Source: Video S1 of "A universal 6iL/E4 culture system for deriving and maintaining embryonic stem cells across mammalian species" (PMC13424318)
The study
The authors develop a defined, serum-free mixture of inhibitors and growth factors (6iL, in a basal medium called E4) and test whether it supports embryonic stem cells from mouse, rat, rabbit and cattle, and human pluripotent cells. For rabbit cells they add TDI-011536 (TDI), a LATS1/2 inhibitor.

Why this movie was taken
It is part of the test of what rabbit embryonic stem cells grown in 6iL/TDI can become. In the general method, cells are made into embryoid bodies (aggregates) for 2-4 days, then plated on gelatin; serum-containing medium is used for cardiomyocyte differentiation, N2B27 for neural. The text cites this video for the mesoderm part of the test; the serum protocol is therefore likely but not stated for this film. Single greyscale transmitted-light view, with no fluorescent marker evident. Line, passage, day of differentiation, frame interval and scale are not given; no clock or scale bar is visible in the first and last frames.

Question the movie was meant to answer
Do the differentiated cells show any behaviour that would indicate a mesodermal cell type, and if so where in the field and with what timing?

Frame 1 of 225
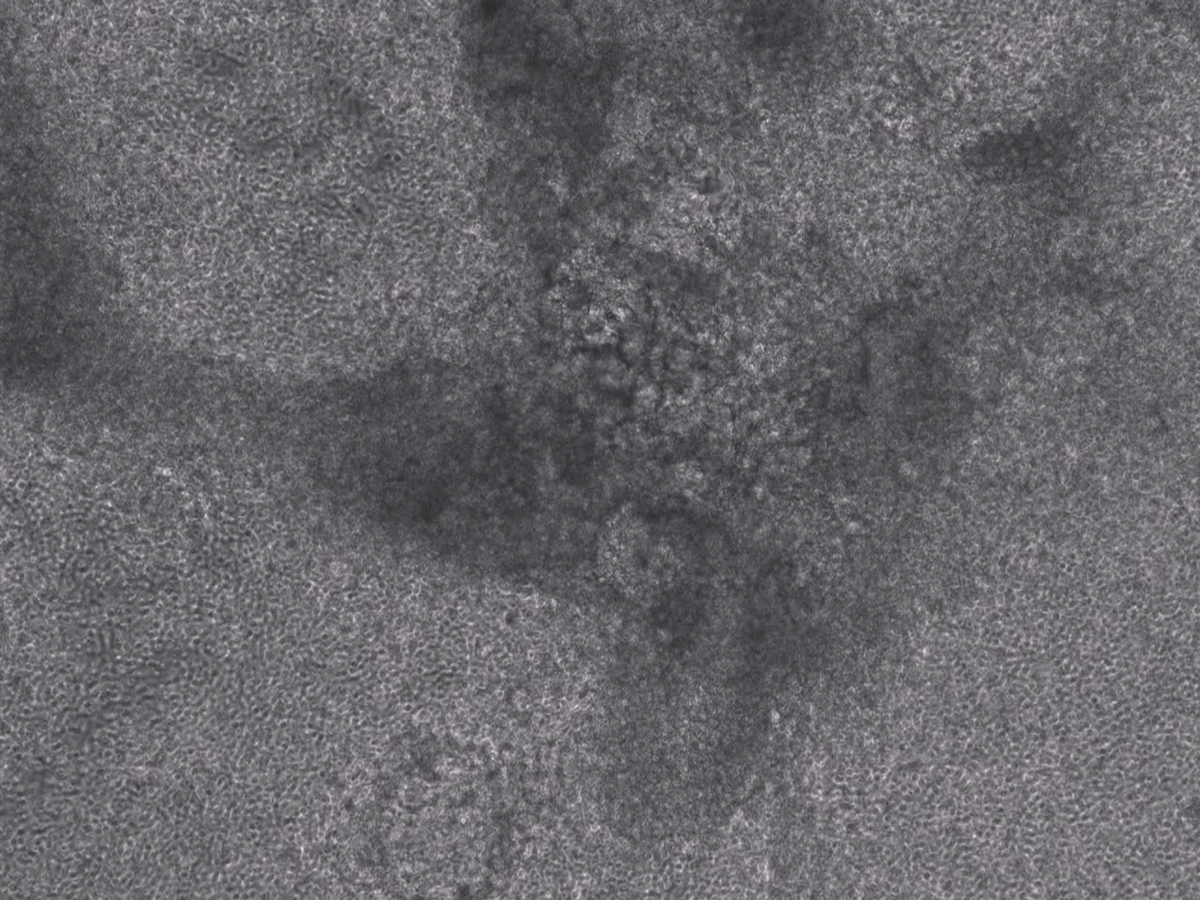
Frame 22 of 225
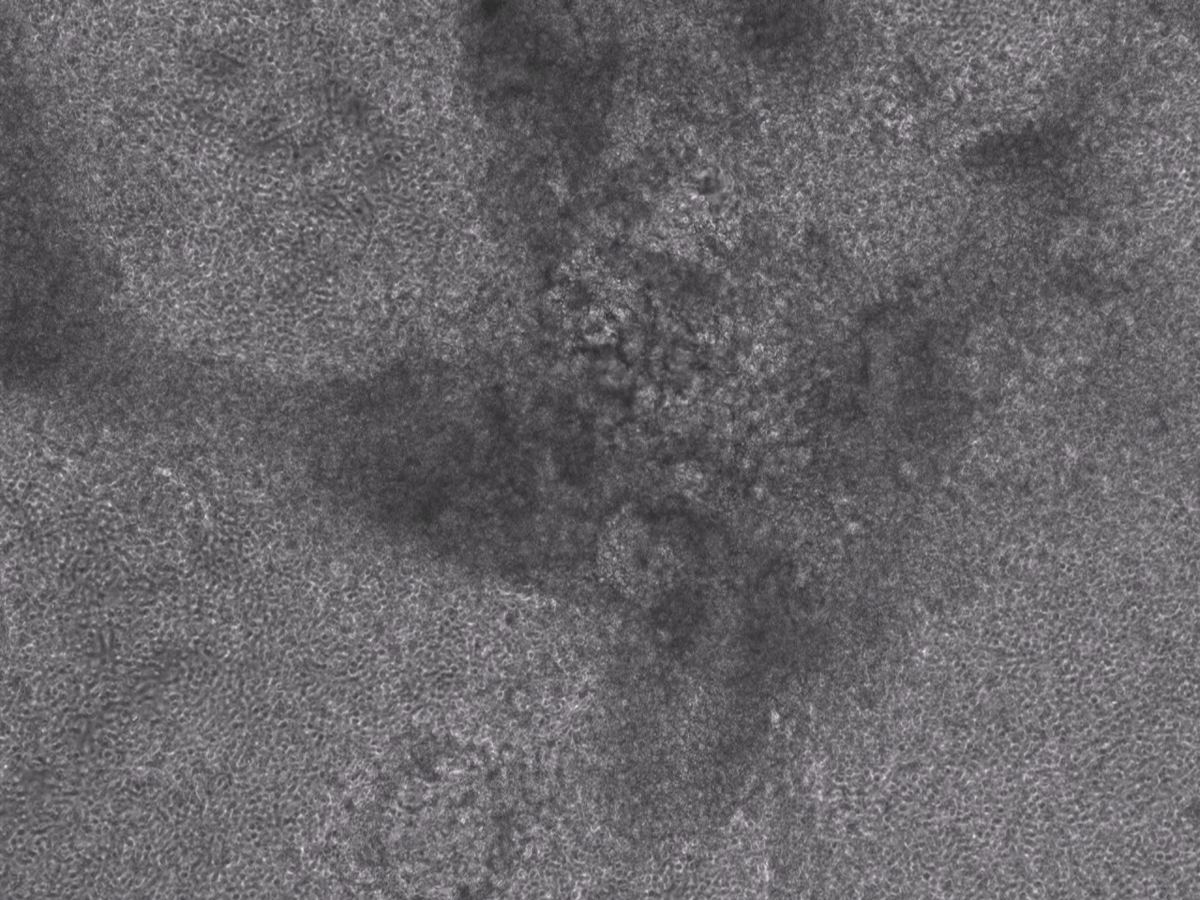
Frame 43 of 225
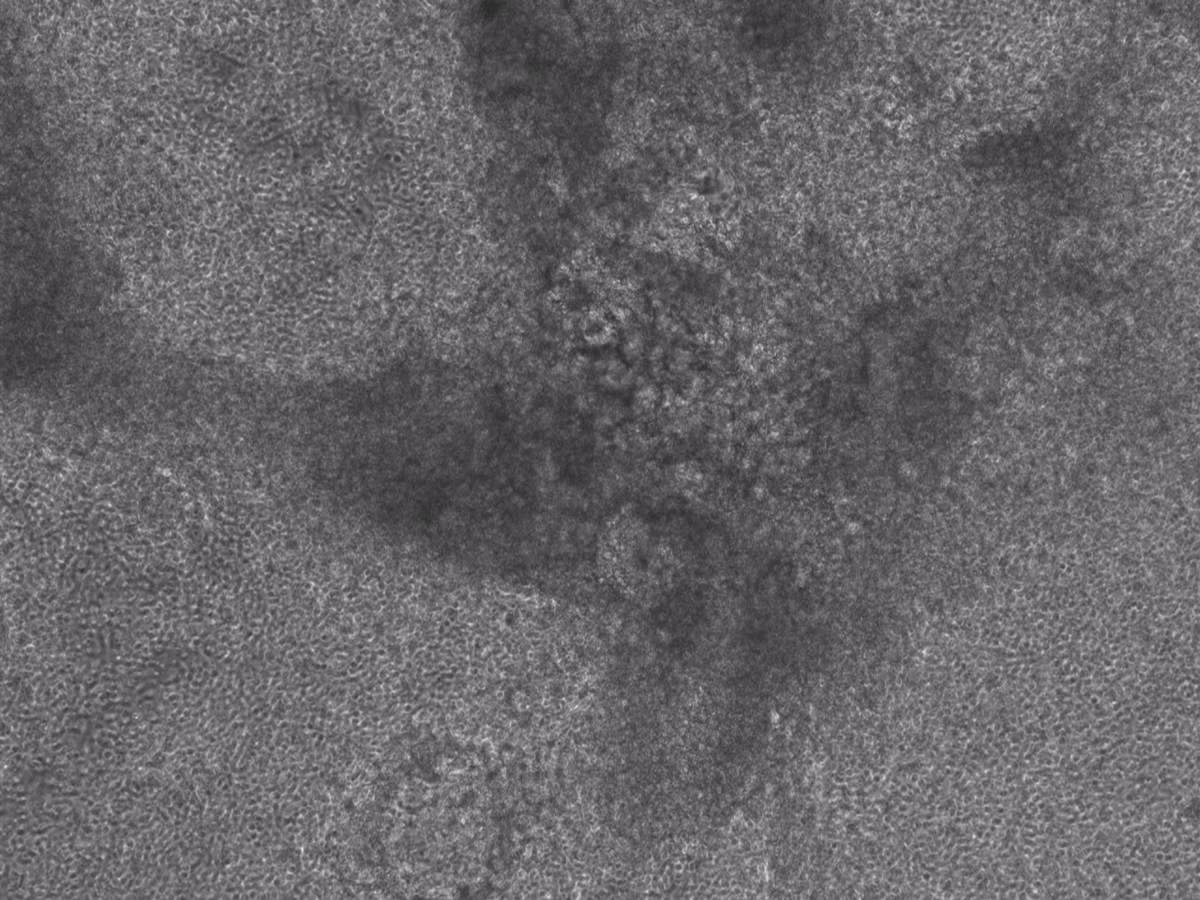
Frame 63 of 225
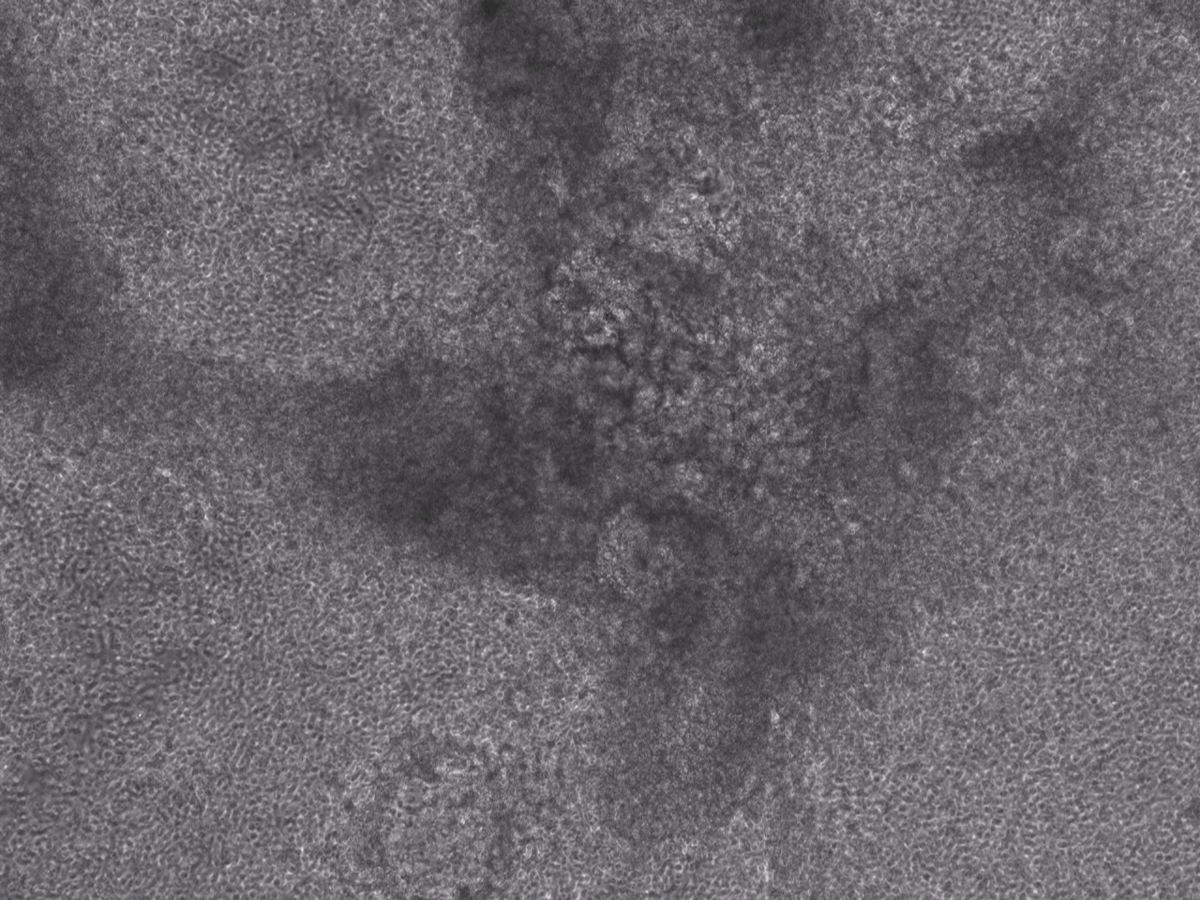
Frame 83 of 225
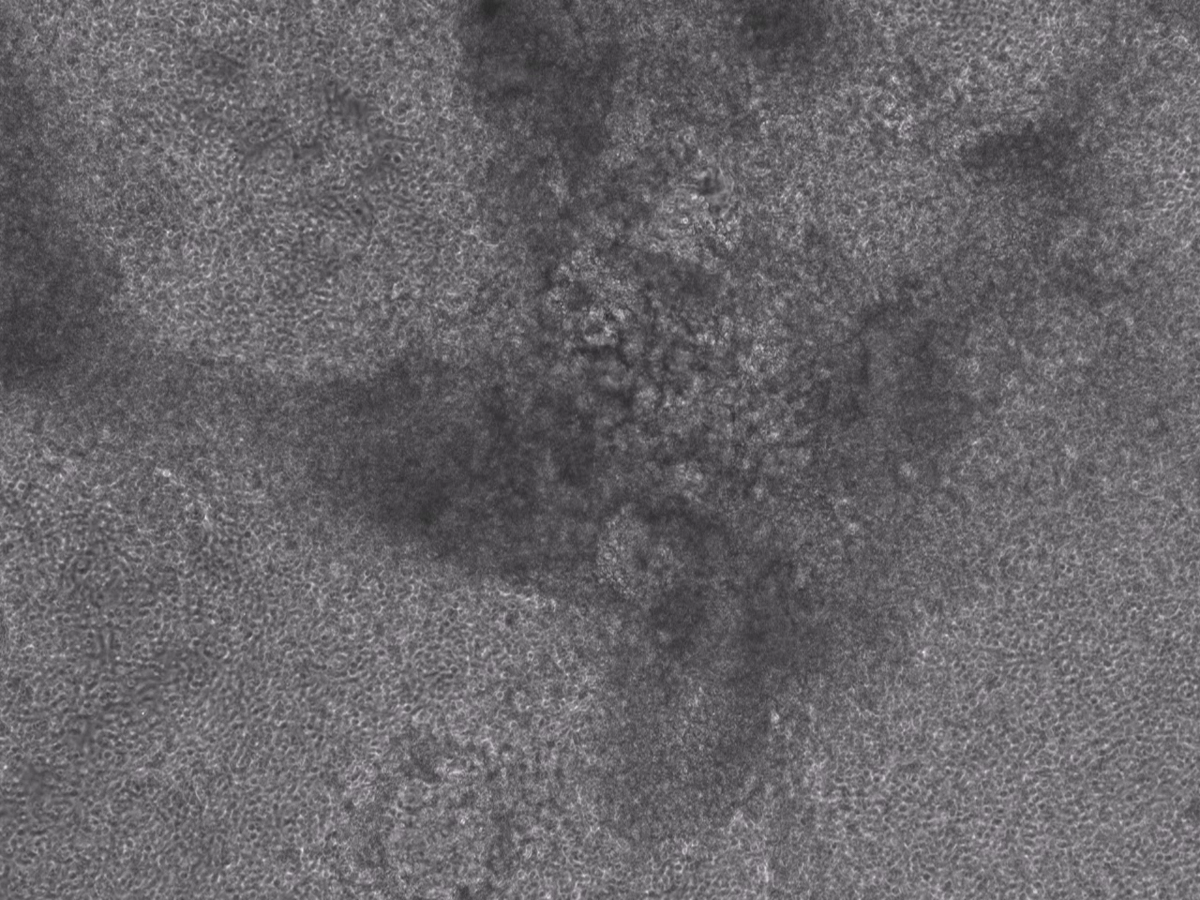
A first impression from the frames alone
One small patch beats thirteen times in a regular rhythm while the rest of the culture stays still. Seen (frame-by-frame notes): contractions peak near frames 8, 24, 42, 58, 75, 94, 111, 128, 146, 165, 183, 200 and 217, with a pull over 2-3 frames, a slower release, and a return to the same rest position. The displacement is under a thousandth of the field width, so it does not show in the contact sheets. Known: spontaneous, evenly spaced contraction is typical of cardiomyocytes, but stem-cell-derived skeletal myotubes can also contract spontaneously. Inference: a small cardiac syncytium in rabbit ES cell derivatives. The film was taken to look for this kind of behaviour, so the location and small size are more notable than the beating itself.

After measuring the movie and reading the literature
A beating heart-muscle-like patch, as the authors state
One patch in a culture grown from rabbit embryonic stem cells pulls itself together thirteen times at nearly even intervals while the cells around it show no comparable movement, which is what the authors say the film shows: beating heart muscle cells.

The cell type of the beating patch cannot be tested here: the film carries no marker, time scale or second example, and I found no cardiac staining of rabbit cells in the paper. What can be tested is the beating, and it is real. It is also what the authors say the film shows.

I tracked motion in small blocks after removing whole-field motion. All 13 beats listed by the first reader are there, each within one frame, with a mean spacing of 17.5 frames and a 5% spread. Each is a pull of two to three frames and a slower release. The shift is at most about 0.6 pixel, 0.05% of the field width, so still sheets hide it. A second method found 0.23-0.42 pixel in four patch windows, 0.14 in a fifth and 0-0.03 pixel in six outside. The tissue pulls inward, which stage vibration would not produce, and the file's flicker and duplicate frames do not match the rhythm.

Three points narrow the claim. A sixth of the field fits only the strongest part; moving tissue covers 20-27% of the width. The surroundings are still only to a limit: synthetic beats of 0.2 pixel were found in 53 of 54 outer blocks, but of 0.1 pixel in only 24. The return to rest is approximate, varying by up to 0.27 pixel, and false beat times still gave six significant blocks of at most 0.10 pixel.

Cardiac muscle is the best reading, about 90% likely. The legend names beating cardiomyocytes, the Methods give a serum protocol for them, and an even, shared rhythm is typical. Fig. 4h, however, stains only neural and endoderm markers. Skeletal myotubes fit less well but are not excluded.

The right side moves before the left in 13 of 13 beats, by a median of about one frame, though by more than half a frame in only 10 of 13 at half rise and almost not at all in one. Spread from a leading site and late passive stretch explain this equally simply, and neither was tested.

The nearest opened paper shows beating outgrowths of wood-mouse stem cells, with a movie and cardiac staining; rat cells give similar films. Only the species differs, and the source already claims that. Two rabbit papers show mesoderm or cardiac markers without beating in the passages read. One film with one patch says nothing about frequency. The finding is ordinary and already in the source.

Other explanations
1. Skeletal myotubes twitching spontaneously: about 6%. For: they can twitch, and no rabbit marker excludes them; a rat teratoma from the same medium contains skeletal muscle (S8 text). Against: 5% CV and one rhythm over the whole patch; no elongated fibres evident by eye.
2. Smooth-muscle-like contraction: about 3%. For: outgrowths can contain it. Against: usually slower, but the unknown frame interval prevents a test.
3. Vibration, stage motion, encoding or focus: <1%. For: compressed file with flicker, duplicates and drift. Against: confined to one patch, converging, absent in outer windows, period unrelated to flicker.
4. For the right-to-left order only: electrical spread from a leading site (about 50%), late passive stretch of the left side (about 40%), encoding effect (about 10%). Not separable here.

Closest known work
Nearest opened: PMC2900228, wood-mouse (Apodemus) ES cells: beating cells in EB outgrowths from day 16 after plating, phase-contrast movie, alpha-actinin and desmin staining. Same kind of evidence, with markers; differs in species. What is left as new beyond it: only the species, which the source itself claims.
PMC13424318 (source, opened): same film, same claim, no measurements found.
PMC5841662 (opened): rat ES/iPS cells; contracting EBs in serum medium, movie, up to 20% cTnT-positive, electrophysiology.
PMC13283986 (opened): rabbit ES cells; DESMIN and TBXT; no beating in matched passages.
PMC12134177 (opened): rabbit iPSCs give SMA+/DESMIN+ cardiac cells in fetuses; no beating culture in matched passages.
PMC10261723, PMC3984432, PMC9583221 (search listings only, not opened): EB beat rates; video correlation of beating; impulse propagation model.

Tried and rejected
Whole-frame difference and a standard-deviation map did not reveal the beat: flicker and drift dominate. A family-wise null from other beat phases was too strict because it contained the beat (only 10 blocks passed); replaced by a per-beat vector test, false onsets and synthetic beats. Drift, duplicates and parity flicker as causes were tested and rejected. Cell-type staining, rate in Hz and conduction speed cannot be obtained from this file.

